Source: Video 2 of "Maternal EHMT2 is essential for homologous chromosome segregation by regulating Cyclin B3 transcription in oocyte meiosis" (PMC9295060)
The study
The authors delete the gene for the histone methyltransferase EHMT2 only in mouse oocytes, from the primordial follicle stage (Ehmt2 fl/fl; Gdf9-Cre, called Ehmt2 GKO), and examine meiotic maturation.

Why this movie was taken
It is the Ehmt2 GKO half of a pair; Video 1 shows control oocytes. GV-stage oocytes were injected with mRNA for a Separase sensor, cultured for 2 h in M2 medium and filmed by confocal microscopy. The sensor is a fusion protein on the chromosomes carrying H2B-mCherry (red) and RAD21-eGFP (green). Active Separase cuts RAD21, so eGFP leaves the chromosomes and only mCherry stays; uncut sensor shows both. The frames appear to be a red-green overlay. One field holds several oocytes; the small box at top right and the "Time" colour bar are software overlays. The clock runs from 0 to about 14 h 45 min over 60 frames (about 15 min apart). Scale bar 50, unit not printed (probably µm).

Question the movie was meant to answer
Does the sensor signal on the chromosomes change during culture of oocytes lacking EHMT2, and if so when and how?

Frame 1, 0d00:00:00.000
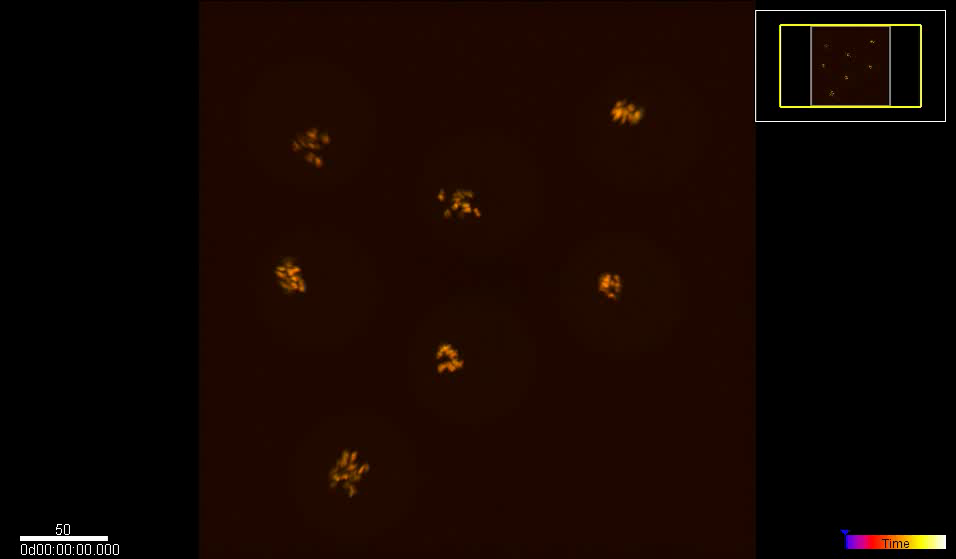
Seven mouse oocytes lacking EHMT2 have condensed their chromosomes and hold them as clusters of short, separate bodies, probably bivalents in early prometaphase I. The faint haze around each set is the oocyte's cytoplasm, roughly 75 µm across if the bar is in µm. No nuclear envelope marker is present, so breakdown of the germinal vesicle is inferred from this compaction.

In a normal first division, a spindle gathers the bivalents and pulls homologs toward opposite poles, while cohesin containing REC8 along the arms holds them together. Securin and CDK1–cyclin B1 keep Separase inactive until the spindle checkpoint is satisfied. APC/C then triggers destruction of both inhibitors, and Separase cuts arm cohesin, letting homologs part and one set leave in the polar body.

The sensor reports that cutting step: RAD21 links eGFP to chromosome-bound H2B-mCherry, so cleavage should release eGFP and leave mCherry behind. At this point eGFP and mCherry overlap on the chromosomes of every oocyte, so most sensor is uncut and Separase has little or no activity. Some sets are compact and others spread, which probably reflects differences in viewing angle or stage. The open question is whether these oocytes ever activate Separase.

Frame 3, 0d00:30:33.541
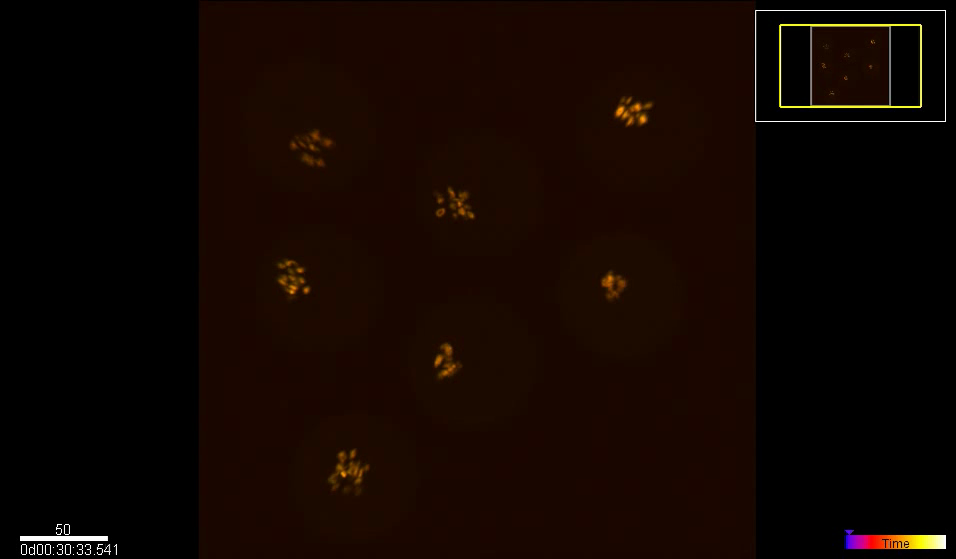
The oocytes are still in what looks like prometaphase I, shuffling their bivalents without separating homologs. Over half an hour the bodies within each cluster shift and reorient by a few micrometres, while each set keeps roughly its place in its oocyte. Microtubules of a young spindle are probably pushing and pulling on them, although the spindle is unlabelled.

In the central oocyte, one body at the cluster's edge resolves as a small closed ring. This is the expected shape of a bivalent whose homologs are joined by crossovers near both ends, with arm cohesin keeping those links in place. The set in the rightmost oocyte encircles a hollow, possibly the "prometaphase belt" that chromosomes form around the early spindle in other mouse oocytes.

Chromosomal eGFP persists alongside mCherry in all seven oocytes, and the balance leans slightly toward eGFP, opposite to what cleavage would produce. Separase therefore shows no detectable activity yet, as expected this early even in normal meiosis.

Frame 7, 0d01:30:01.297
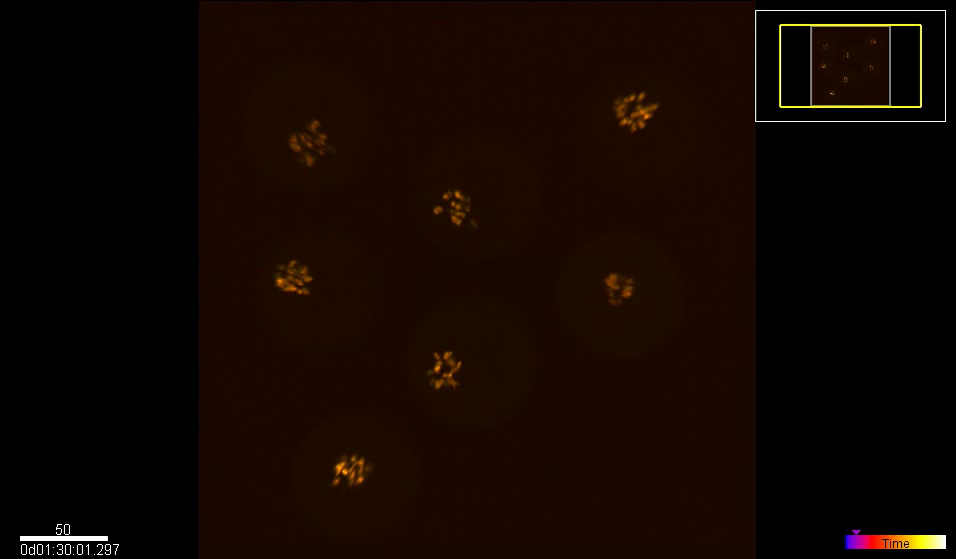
The oocytes are still in prometaphase I, but their bivalents are becoming more ordered, probably as the bipolar spindle takes shape. In the lower central oocyte, a tight clump opens over the hour into a ring of separate bodies around an empty core, and the upper right oocyte's set spreads into a rosette. Both support the belt idea raised for the rightmost oocyte: in normal mouse oocytes, bivalents are pushed to the surface of the young spindle and encircle it, so a ring would be a belt viewed end-on.

The lowest oocyte instead draws its set together, with many bodies now lying roughly parallel, as if the spindle were beginning to orient them. The central oocyte still has one body at its edge and now a faint one on the opposite side, perhaps bivalents yet to congress.

No set has split, and chromosomal eGFP persists with mCherry. The slight eGFP lean noted earlier varies between frames, so it carries no meaning. Separase activity remains undetectable.

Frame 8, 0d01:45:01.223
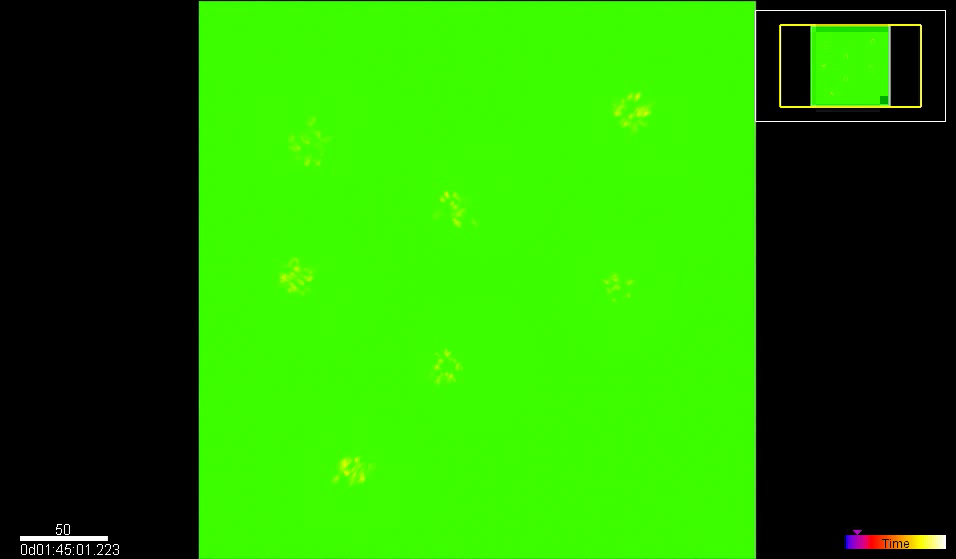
The oocytes remain in prometaphase I, with no sign that homologs have begun to part. Their mCherry-marked chromosomes keep nearly the same arrangement as 15 minutes earlier: the lower central and upper right oocytes still hold open rings, the lowest oocyte keeps its set gathered, and the central oocyte still has bodies lying outside its main group. This stability fits slow rearrangement on a forming spindle, which in normal mouse oocytes takes hours.

Separase activity cannot be read at this moment, because the eGFP channel is saturated across the whole field, probably by stray light or a detector or display fault. The flood is not eGFP released by cleavage: it fills the medium between oocytes as evenly as the cells, whereas a freed fragment would stay within each oocyte's cytoplasm. Whether eGFP is still on the chromosomes must be judged once the channel recovers.

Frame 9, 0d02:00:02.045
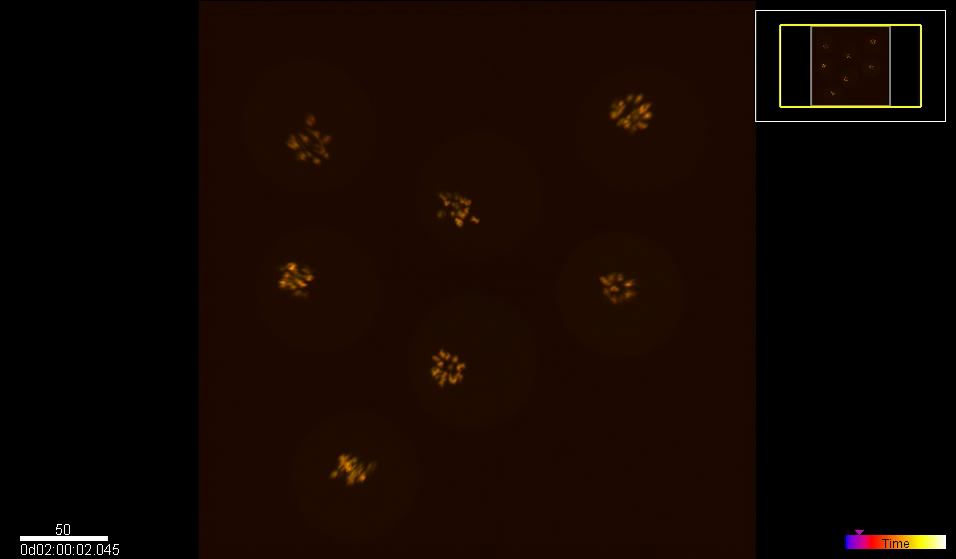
The oocytes are still in prometaphase I with Separase undetectable. With the eGFP channel readable again, chromosomal eGFP still accompanies mCherry in all seven, so the flood at 1 h 45 min hid no wholesale cleavage of the sensor. The balance on each set is the same as at 1 h 30 min or marginally toward eGFP, whereas cutting would shift it toward mCherry.

The bivalents largely keep their arrangement. In the lower central oocyte they form a closed rosette with one faint body inside, and the upper right set keeps an open centre, consistent with belts seen end-on. If so, the body inside the lower central rosette probably lies within the spindle or nearer a pole. The rightmost oocyte has spread its compact set into separate bodies, one or two of which lie across its centre. The lowest oocyte's roughly parallel bodies could be a belt seen from the side. The central oocyte still has a body at the edge of its group, and the upper left oocyte has one apart from its loose set, so alignment is probably incomplete. Homologs remain joined, as expected while arm cohesin is intact.

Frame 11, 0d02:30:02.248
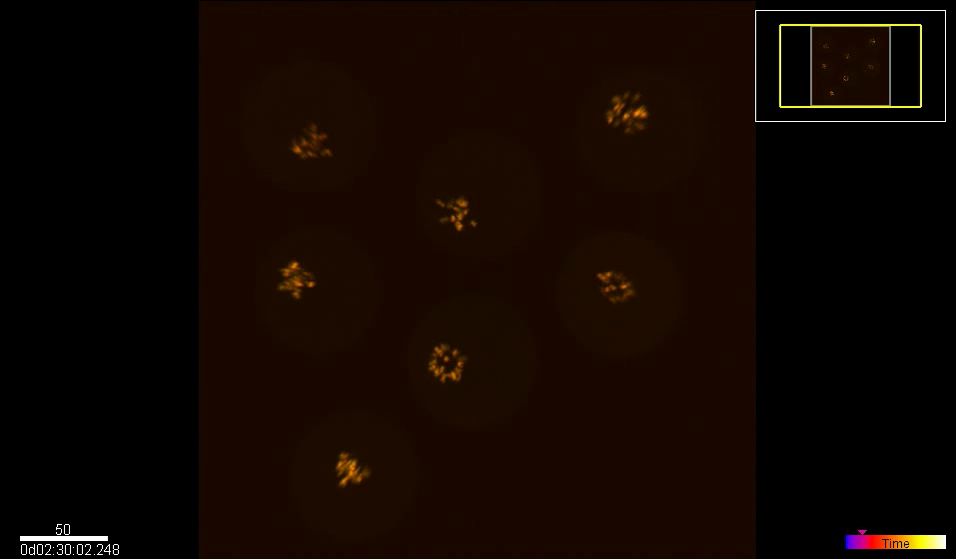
The oocytes are still in prometaphase I, and their bivalents are moving individually while homologs stay paired. The upper left oocyte draws its loosely spread bivalents into a tighter cluster, including the body that lay apart at 2 h, although one at the edge still stands slightly off. This could be congression or a tilt of the spindle. The lowest oocyte's set has also shortened.

The lower central oocyte's ring opens slightly wider, and the body inside it is now sharp and off-centre, so this bivalent is moving relative to the belt or coming into focus. The central oocyte still has outlying bodies, so alignment remains incomplete.

Chromosomal eGFP persists with mCherry in all seven. The cytoplasm shows a little more clearly against the medium, but without chromosomal eGFP loss this is more likely sensor still being translated, or channel drift, than cleavage.

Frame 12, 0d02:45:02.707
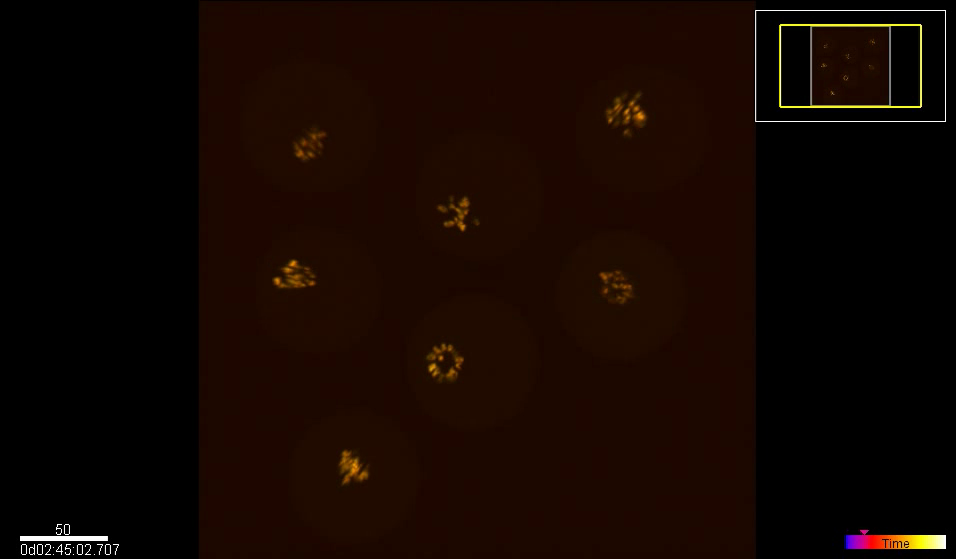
The oocytes are still in prometaphase I, and the leftmost oocyte is reorganising its bivalents fastest. In 15 minutes its irregular clump becomes a broader, flatter group, with many bodies lying roughly parallel along its length. Spindle microtubules are probably starting to pull homologs toward opposite poles while arm cohesin holds them together, which would line bivalents up with the spindle axis. A tilt of the whole spindle could give a similar view. Because the bodies also spread along that direction, they do not yet form a compact metaphase plate. No gap divides the group, so its widening is not anaphase.

The upper left oocyte's set tightens further, its bodies now slanting in a similar direction. The lower central oocyte keeps its ring with a body inside, while the rightmost oocyte still has several bivalents lying across its centre. The central oocyte's outlying body remains, though fainter.

All seven sets retain eGFP with mCherry, so these movements occur without detectable Separase activity.

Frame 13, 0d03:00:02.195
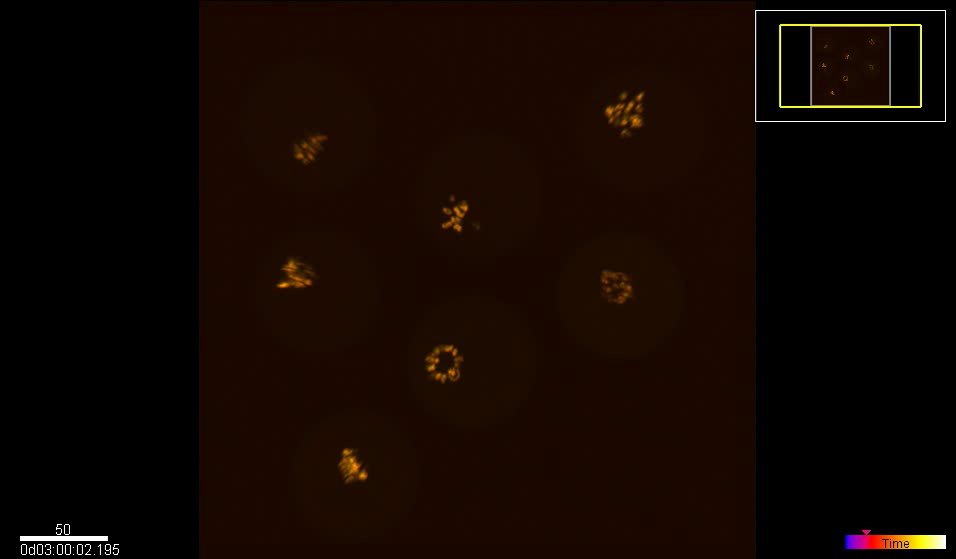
The oocytes are still in prometaphase I, and the lower central one appears to be bringing its stray bivalent into the belt. The body that lay inside its ring now sits against the ring's inner edge, leaving the core open. Motors and growing microtubules probably pushed it outward to the spindle surface, although a small tilt of the spindle could look the same. Another bivalent on this ring now resolves as a curved loop, as expected when crossovers and arm cohesin still hold homologs together.

In the upper right oocyte, many bodies are elongated along a shared slant, probably as spindle forces begin to stretch the bivalents. The central oocyte draws one side of its group inward, but a body above it and a fainter one beside it stay apart, so congression is incomplete.

The dimmer sets, rightmost and upper left, lean slightly toward mCherry, but they have done so since the start and the lean is not growing. All seven retain chromosomal eGFP, so Separase activity remains undetectable.

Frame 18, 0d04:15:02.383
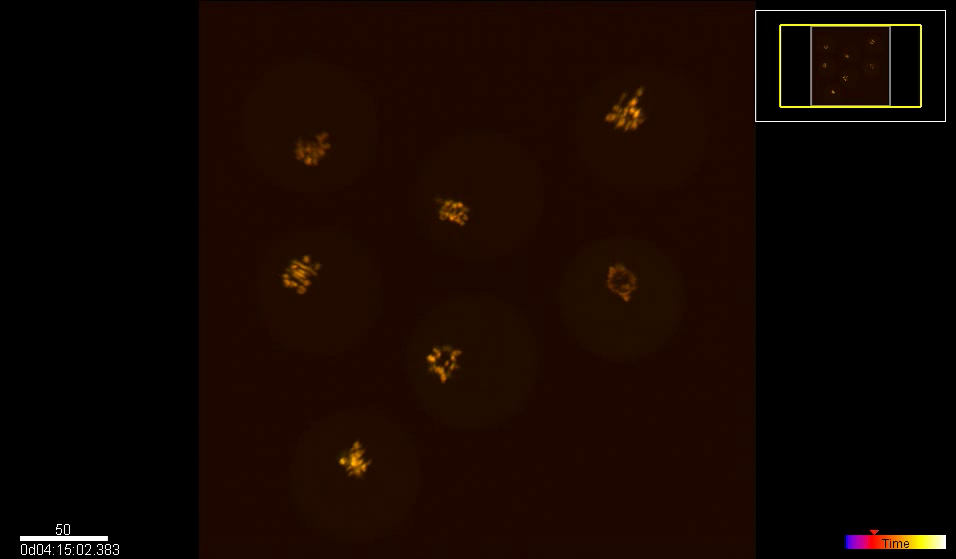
The oocytes are still in prometaphase I, gathering some bivalents while others lose alignment. In the central oocyte, the outlying bodies are drawn into the group over 75 minutes, leaving a compact cluster with only a faint protrusion. This looks like congression, probably by motors and kinetochore microtubules.

The lower central oocyte goes the other way: its ring distorts within about half an hour, then a body reappears inside it. This weakens my earlier reading that its stray bivalent had joined the belt; spindle tilt could also contribute. The lowest oocyte briefly narrows its set into a plate-like band, then loses that order, so it has not settled into a stable metaphase.

In the leftmost oocyte, elongated parallel bodies persist, which suggests spindle tension on homologs that cohesin still holds together. No set divides, and all seven keep chromosomal eGFP. The rightmost set still leans toward mCherry, but without clear eGFP loss, Separase activity remains undetectable.

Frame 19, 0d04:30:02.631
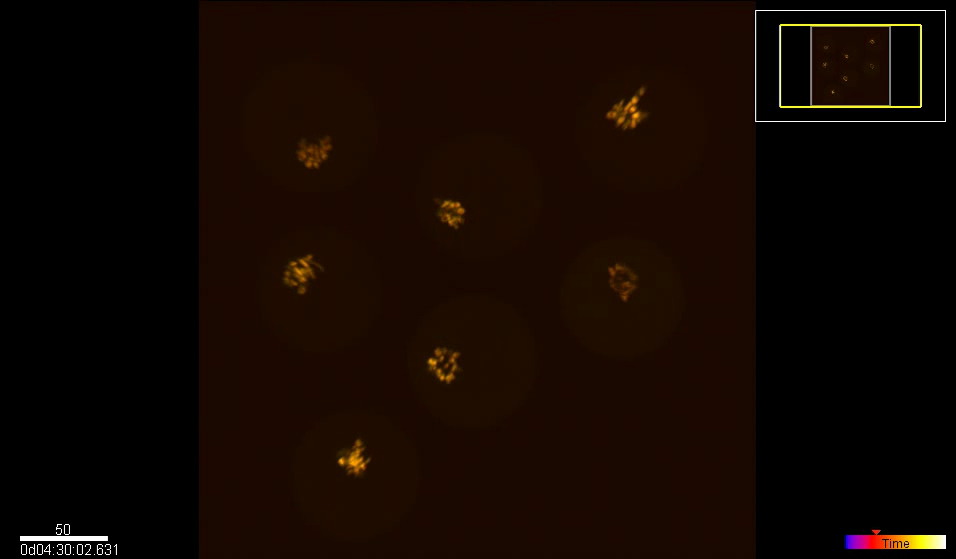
The oocytes are still in prometaphase I, with spindle forces probably stretching individual bivalents while cohesin keeps homologs joined. In the leftmost oocyte, a body at the edge of the set becomes a thin, curved strand reaching away from the group. It could be a bivalent pulled along its length by kinetochore microtubules, although a turn into side view would look similar. In the upper right oocyte, the protruding bodies line up into a slanting, beaded row that points away from the main group. The beads suggest several bivalents end to end, probably on a common spindle fibre path, rather than one stretched chromosome.

The lower central oocyte rounds its distorted ring back into a more even rosette within 15 minutes, yet keeps a body inside it. The belt therefore seems to be fluctuating rather than breaking down, with at least one bivalent still off it. The central and lowest oocytes barely change their clusters, and neither forms a stable plate.

All seven sets retain eGFP with mCherry and none divides, so Separase activity remains undetectable at four and a half hours.

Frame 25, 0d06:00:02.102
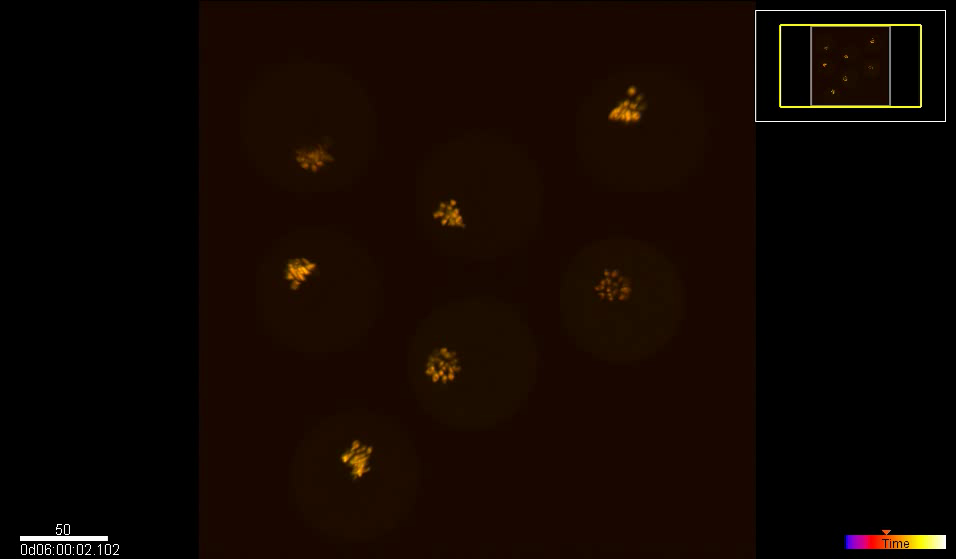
The oocytes appear to be moving from belt-stage prometaphase toward metaphase I, at different rates. In the lower central and rightmost oocytes, hollow rings fill with separate bodies, most clearly after about 5 h 15 min. In normal mouse oocytes, bivalents similarly leave the belt and enter the spindle to form a plate. The body seen earlier inside the lower central ring may therefore have been an early sign of this conversion rather than a stray, though spindle tilt could contribute.

The leftmost oocyte packs its bivalents into a tighter, parallel array and draws in a body that lay below the group, which fits biorientation under tension. In the upper right oocyte, the slanting row of bivalents shortens and breaks up as most of them join a plate-like band. At 6 h one stands clearly above it, with fainter ones at the band's edge, so alignment there is incomplete. The central oocyte's group still reshuffles.

No homolog sets separate, and chromosomal eGFP remains with mCherry in all seven, so Separase activity is still undetectable at six hours.

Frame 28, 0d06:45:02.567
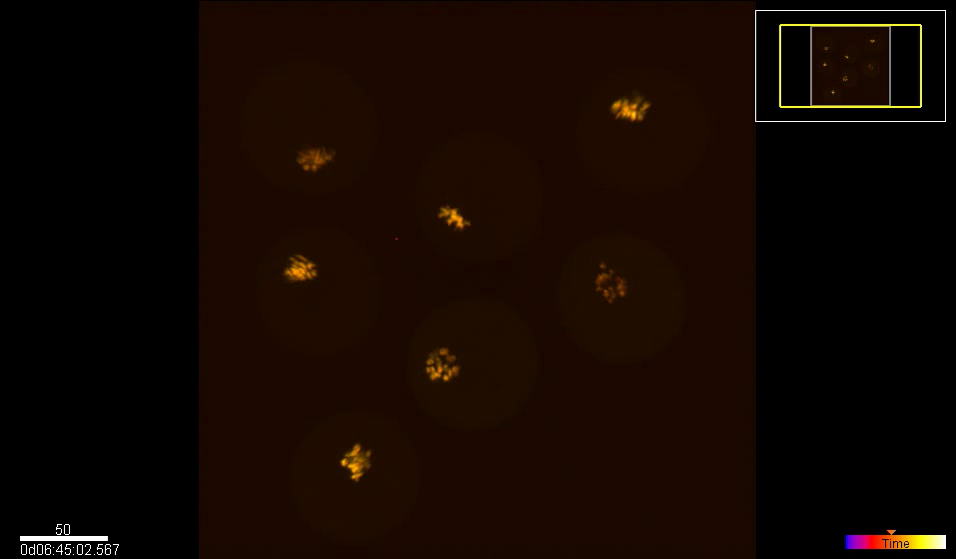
The oocytes continue toward metaphase I, but only some gain alignment. In the upper right oocyte, the bivalents above the plate-like band close in and fade over about 30 minutes, leaving one broad band by 6 h 45 min. The central oocyte condenses its loose group into a narrow, slanting band within the same time. Both changes fit congression, probably as kinetochores attach to opposite poles and balanced pulling centres the bivalents, although a turn to side view could contribute. The central band keeps jagged protrusions, so it is not yet an even plate. The leftmost oocyte draws in its trailing edge and holds its parallel, stretched bivalents.

The lower central oocyte keeps several bivalents inside its rosette, so its conversion from hollow belt to filled plate is holding, although one sector looks thin. The rightmost oocyte goes the other way: it reopens a hollow centre and leaves a body outside the ring, so its filling at six hours did not last.

No set divides, and eGFP stays with mCherry on all seven, so Separase activity remains undetectable.

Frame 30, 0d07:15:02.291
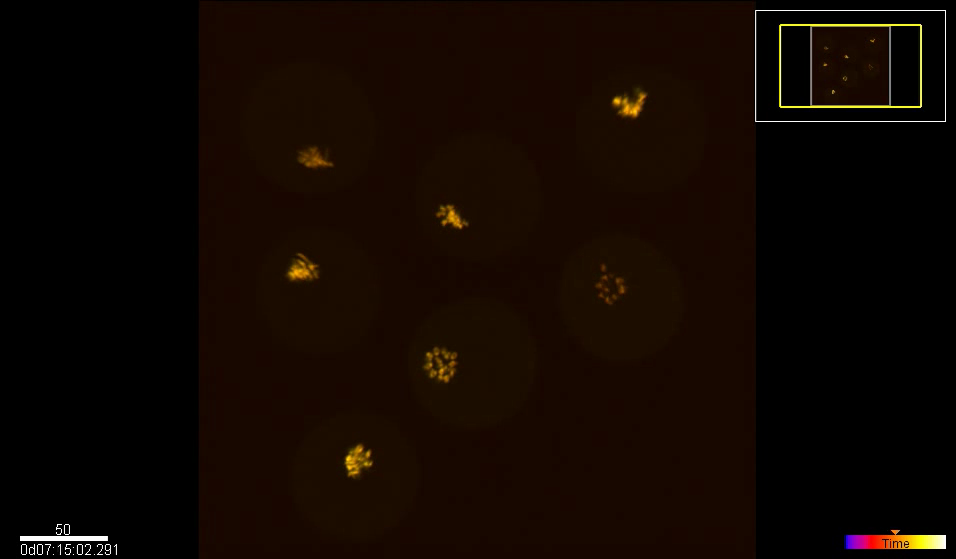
The oocytes are still short of a stable metaphase I: some lose the alignment gained by 6 h 45 min while one gains it. In the upper right oocyte, the broad band bends into a cup within 15 minutes, with bivalents rising at both ends, and the bend deepens by 7 h 15 min. The central oocyte's narrow band loosens and broadens at one end. Both bands were therefore transient or partly a matter of viewing angle. Unstable kinetochore attachments could cause this, though spindle rotation remains possible. The upper left oocyte meanwhile flattens its broad cluster into a narrow band with a tapering end, as a plate turning side-on or forming would.

The lower central oocyte evens out its rosette with bodies still inside it, and the rightmost keeps an open ring with one bivalent outside. The leftmost still holds stretched, parallel bivalents.

No homolog sets part, and chromosomal eGFP persists in all seven. The rightmost set looks dimmer overall, which may be focus; cleavage would selectively remove eGFP. In normal mouse oocytes, anaphase I often comes about 7–10 h after nuclear breakdown, and none of the ten control oocytes in the paired Video 1 has cut its sensor by this clock time, so missing Separase activity is not yet abnormal.

